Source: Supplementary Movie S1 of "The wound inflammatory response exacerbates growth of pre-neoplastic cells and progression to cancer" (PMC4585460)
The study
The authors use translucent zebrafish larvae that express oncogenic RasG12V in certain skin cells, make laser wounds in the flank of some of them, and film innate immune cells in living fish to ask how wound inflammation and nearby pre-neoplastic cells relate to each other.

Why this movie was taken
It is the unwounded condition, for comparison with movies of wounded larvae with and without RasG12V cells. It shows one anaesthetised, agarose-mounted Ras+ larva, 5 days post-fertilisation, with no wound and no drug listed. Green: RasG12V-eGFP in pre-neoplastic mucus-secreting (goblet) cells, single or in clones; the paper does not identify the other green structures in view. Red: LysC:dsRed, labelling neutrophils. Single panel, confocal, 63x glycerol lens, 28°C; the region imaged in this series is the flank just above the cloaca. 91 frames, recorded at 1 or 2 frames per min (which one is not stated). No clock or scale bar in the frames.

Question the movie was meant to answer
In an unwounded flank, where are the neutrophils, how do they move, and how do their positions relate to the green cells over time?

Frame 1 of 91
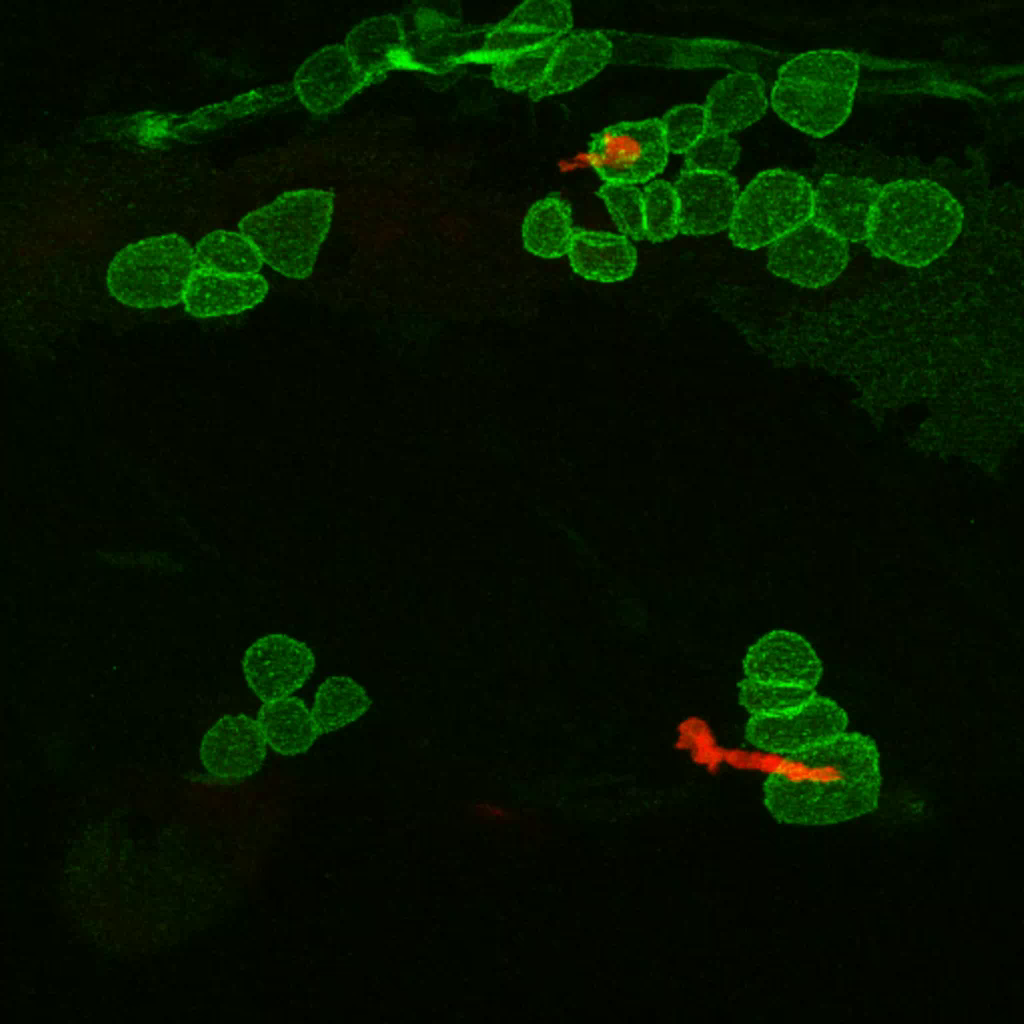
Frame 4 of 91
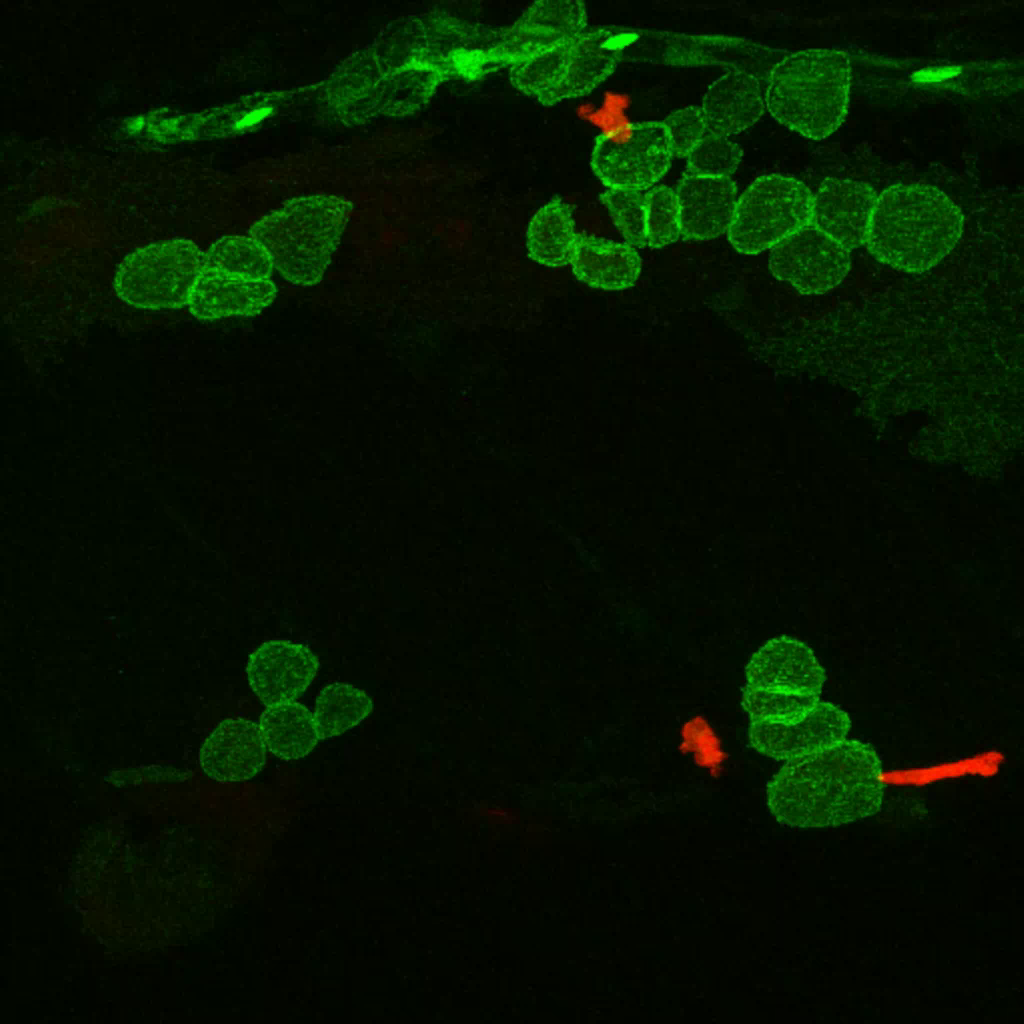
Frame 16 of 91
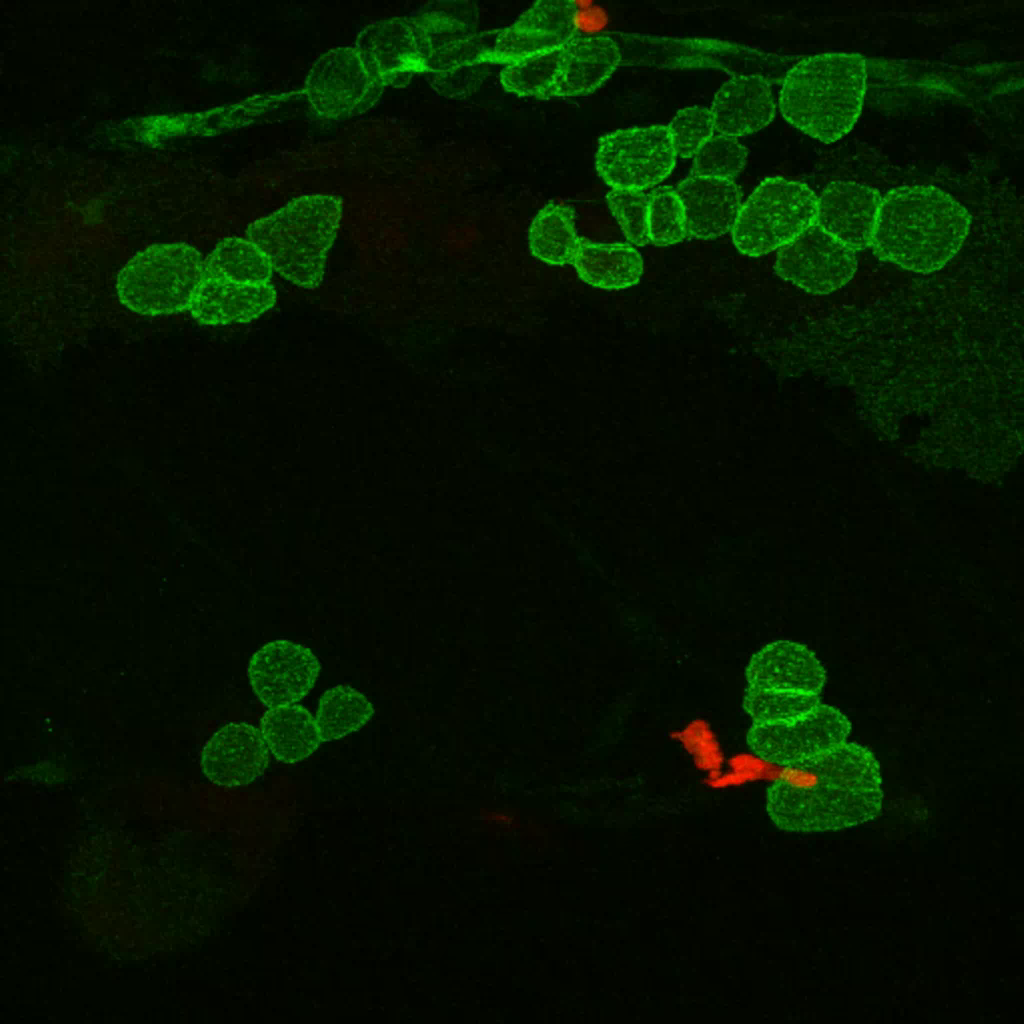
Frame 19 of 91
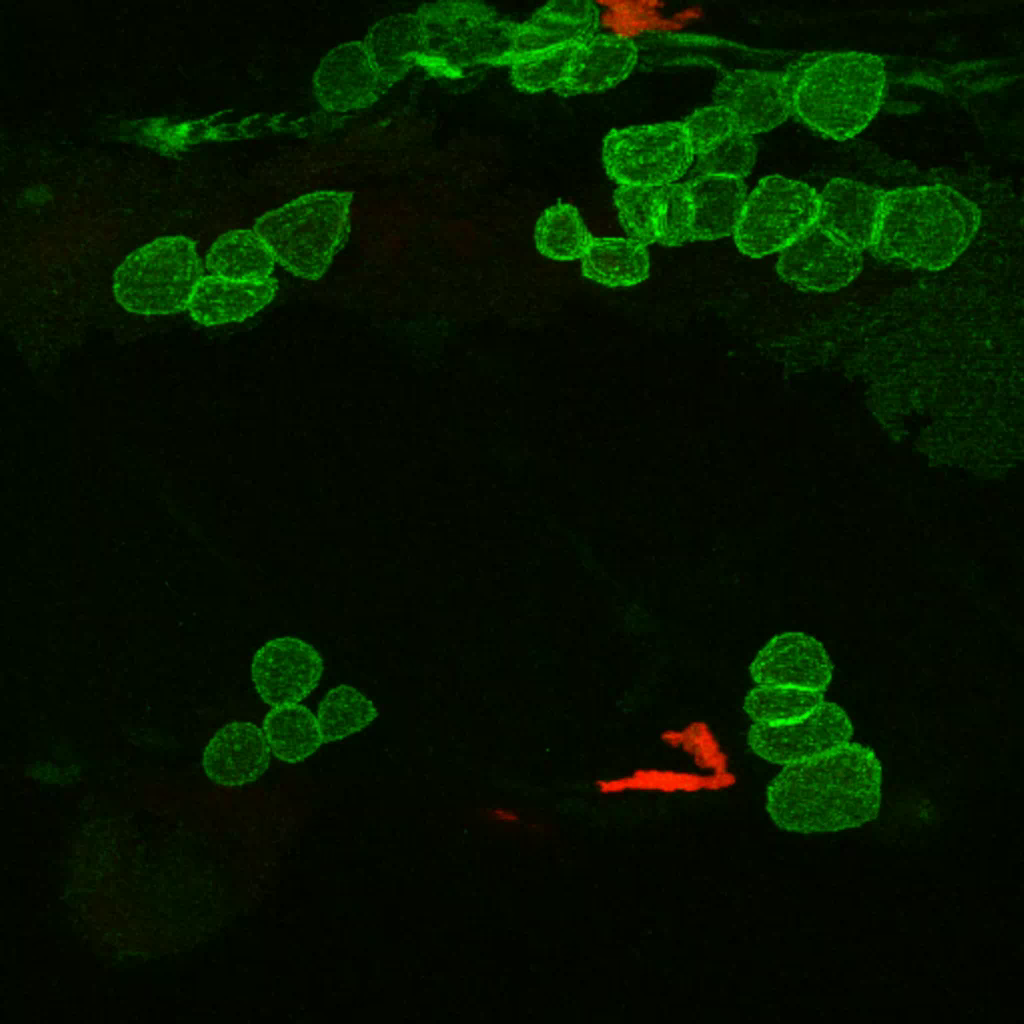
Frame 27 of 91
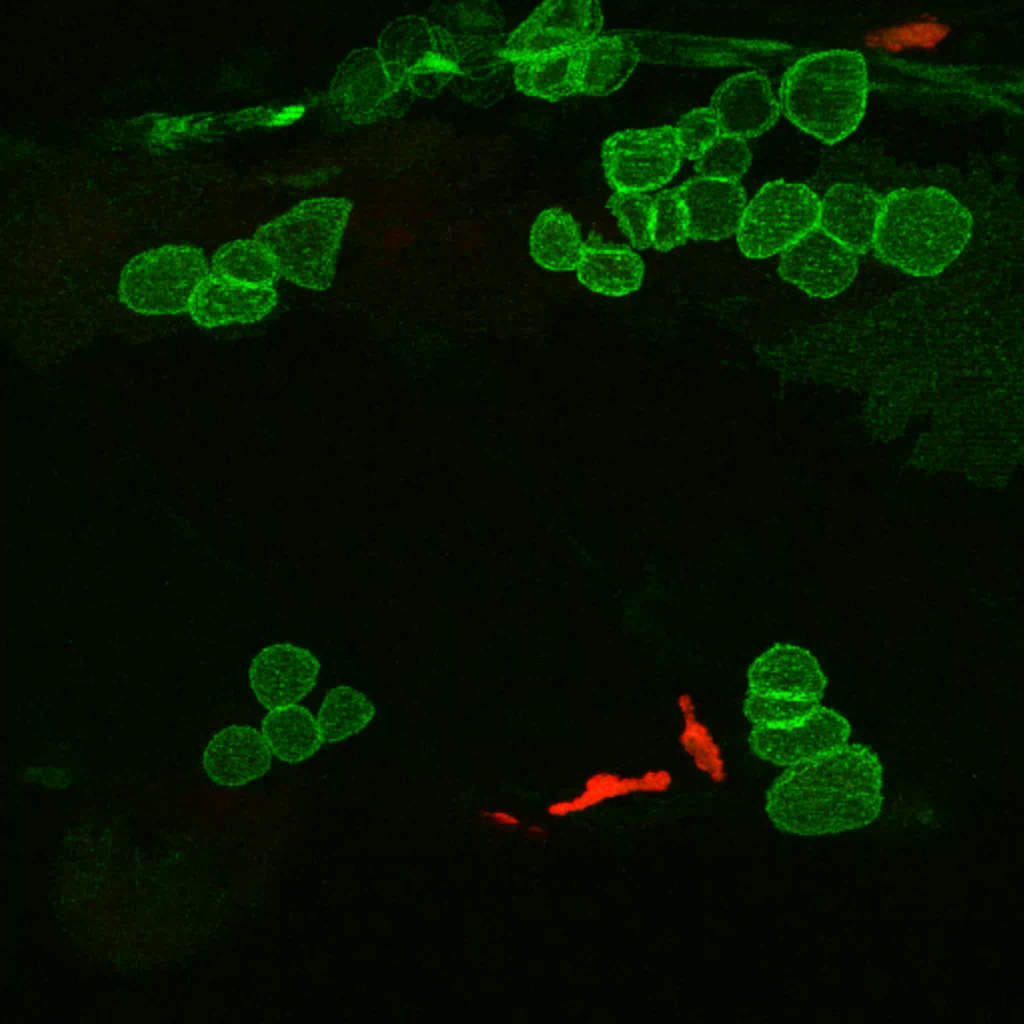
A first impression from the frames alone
Faint line across the largest RasG12V cell may be the track the slender neutrophil uses. Seen: a faint eGFP line crosses this cell whether or not a neutrophil lies over it (for example frames 6, 70, 75). Around frame 73 a faint eGFP filament also continues beyond the cell at nearly the same level. Faint elongated eGFP bodies appear and vanish at a similar level on the other side of the foursome (for example frames 4, 26, 44, 52). The slender neutrophil makes its straight crossings close to this line. Inference: the line may not belong to the RasG12V cell. It may be a nerve, fine vessel or septal structure beneath it that guides the neutrophil, so the repeated visits would come from tissue geometry rather than attraction to Ras. The signal is very weak and the alignment was judged by eye.

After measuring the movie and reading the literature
Neutrophil runs a straight lane beneath Ras cells
In one unwounded fish, a single neutrophil crossed a clone of cancer-like skin cells four times along almost the same straight line, at first without slowing there, so some visits may be passing traffic; the faint line seen across one of those skin cells is real but is not shown to be the track.

The test that would settle this, the depth of the line with a tissue marker, cannot be run on a flat movie. The test that could be run, whether the line continues beyond the cell, came out against the reader.

The line itself is real. It is by far the strongest straight feature in the largest Ras cell, present throughout, in 1 of 6 cells scanned here and in none of 7 scans in Movie S3. Just outside the cell the median image has no ridge at that level. The filament at frame 73 lasts one frame and fits a passing faint green, dsRed-negative body. The elongated bodies on the left also travel, pause and reverse. Two short static segments exist, and the neutrophil follows one of them.

What stands is narrower. One neutrophil crosses the clone four times, with a scatter of 2-3 pixels against a body about 15 wide. Before frame 58 it moves faster over the large Ras cell than elsewhere: none of 14 steps there is slow, against 14 of 28 elsewhere. Right of the cell, all 5 detections of moving green bodies lie on its path; left of it only 2 of 4 do. This fits a tissue corridor with a clone lying over it. Guidance as a cause is untested.

Other results pull back. The neutrophil touches the clone in 54 of 91 frames. From frame 57 it stops there, then leaves the lane to follow the clone's lower edge, as attraction would predict. In S3 a similar lane is present but an oblique band is equally strong, and S2 has none. The in-cell line lies mostly 3-8 pixels from the path, so a fold or overlapped edge of the Ras cell is more likely than a track.

The source paper draws the straight track and footprint in Fig 2B' and B'' and describes visits to clones. Fig S6 shows red cells massed along the lower trunk, compatible with a ventral route. The nearest paper, from the same group, already reports neutrophils on a straight 'normal patrolling path' along the horizontal myoseptum, from which Ras cells distract them. Track-bound neutrophils are therefore known. What is left is one larva in which such a path seems to run under a clone and to be shared with other moving cells, a caution for contact counts. Comparing clones on and off the path, with depth and markers, would test it.

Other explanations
1. The line belongs only to the Ras cell (membrane fold, overlapped edge, early furrow) and alignment is chance: about 65%. For: not traced beyond the cell, offset from path. Against: nearly parallel to the path, unlike 5 other cells here. Chosen post hoc.
2. Attraction to the Ras clone with no corridor: about 30%. For: contact in 54 of 91 frames, late clone-hugging; H2O2-dependent recruitment in PMC3001901. Against: 0 of 14 slow steps over the big cell before frame 58, against 14 of 28 elsewhere; PMC3001901 reports slowing near Ras cells. Both may act together.
3. The frame-73 filament is a Ras-cell tether of the kind in PMC3001901: about 10%. Against: one frame, within a left-to-right series of a moving body.
4. Bleed-through: under 3%. Red masked; bodies nearly red-free.
5. Compression, drift or averaging: under 5%. Seen in raw frames and three time blocks.
6. Vessel, lymphatic, nerve or septum as the corridor: cannot be separated.

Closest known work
PMC3001901 (Feng 2010; opened by keyword passages), nearest. Same group and transgenes: in unwounded 4-dpf eGFP controls LysC:DsRed+ cells follow the horizontal myoseptum (meandering index 0.93), a 'normal patrolling path' from which Ras cells distract them; also tethers and a pale green macrophage. Left as new: repeated passes of 1 neutrophil beneath a Ras clone, faster there than elsewhere, and green dsRed-negative movers on the same path. The lane here may or may not be the myoseptum.
PMC9285731 (opened by keyword passages): macrophages patrol and crawl along the injured lateral line. Same: leukocytes on a linear structure. Different: injury, macrophages, no Ras.
PMC5848073 (abstract only): macrophages patrol axons. Different cell and setting.
PMC12889812 (abstract only): neutrophils dilate paths through epithelium; no fixed lane in the abstract.

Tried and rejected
A continuous filament through the cell and beyond: rejected. Frame-73 filament as fixed: rejected. Bleed-through: rejected. Left spindles as flicker: rejected, continuous travel with reversals. Ridge as a common feature of Ras cells: not found in 5 others here or 7 S3 scans; S3 scans are weaker evidence because drift and compression are larger. My earlier wording 'many neutrophils use one S3 lane': withdrawn; cells were not tracked and an oblique band is as strong. First S3 column statistics: too wide a window. S2 as a repeat: not detected (same scan finds the S1 lane, 0.143). Earlier claim that long pauses are all away from the clone: true only before frame 57. Speed in um/min: not given, interval unstated.

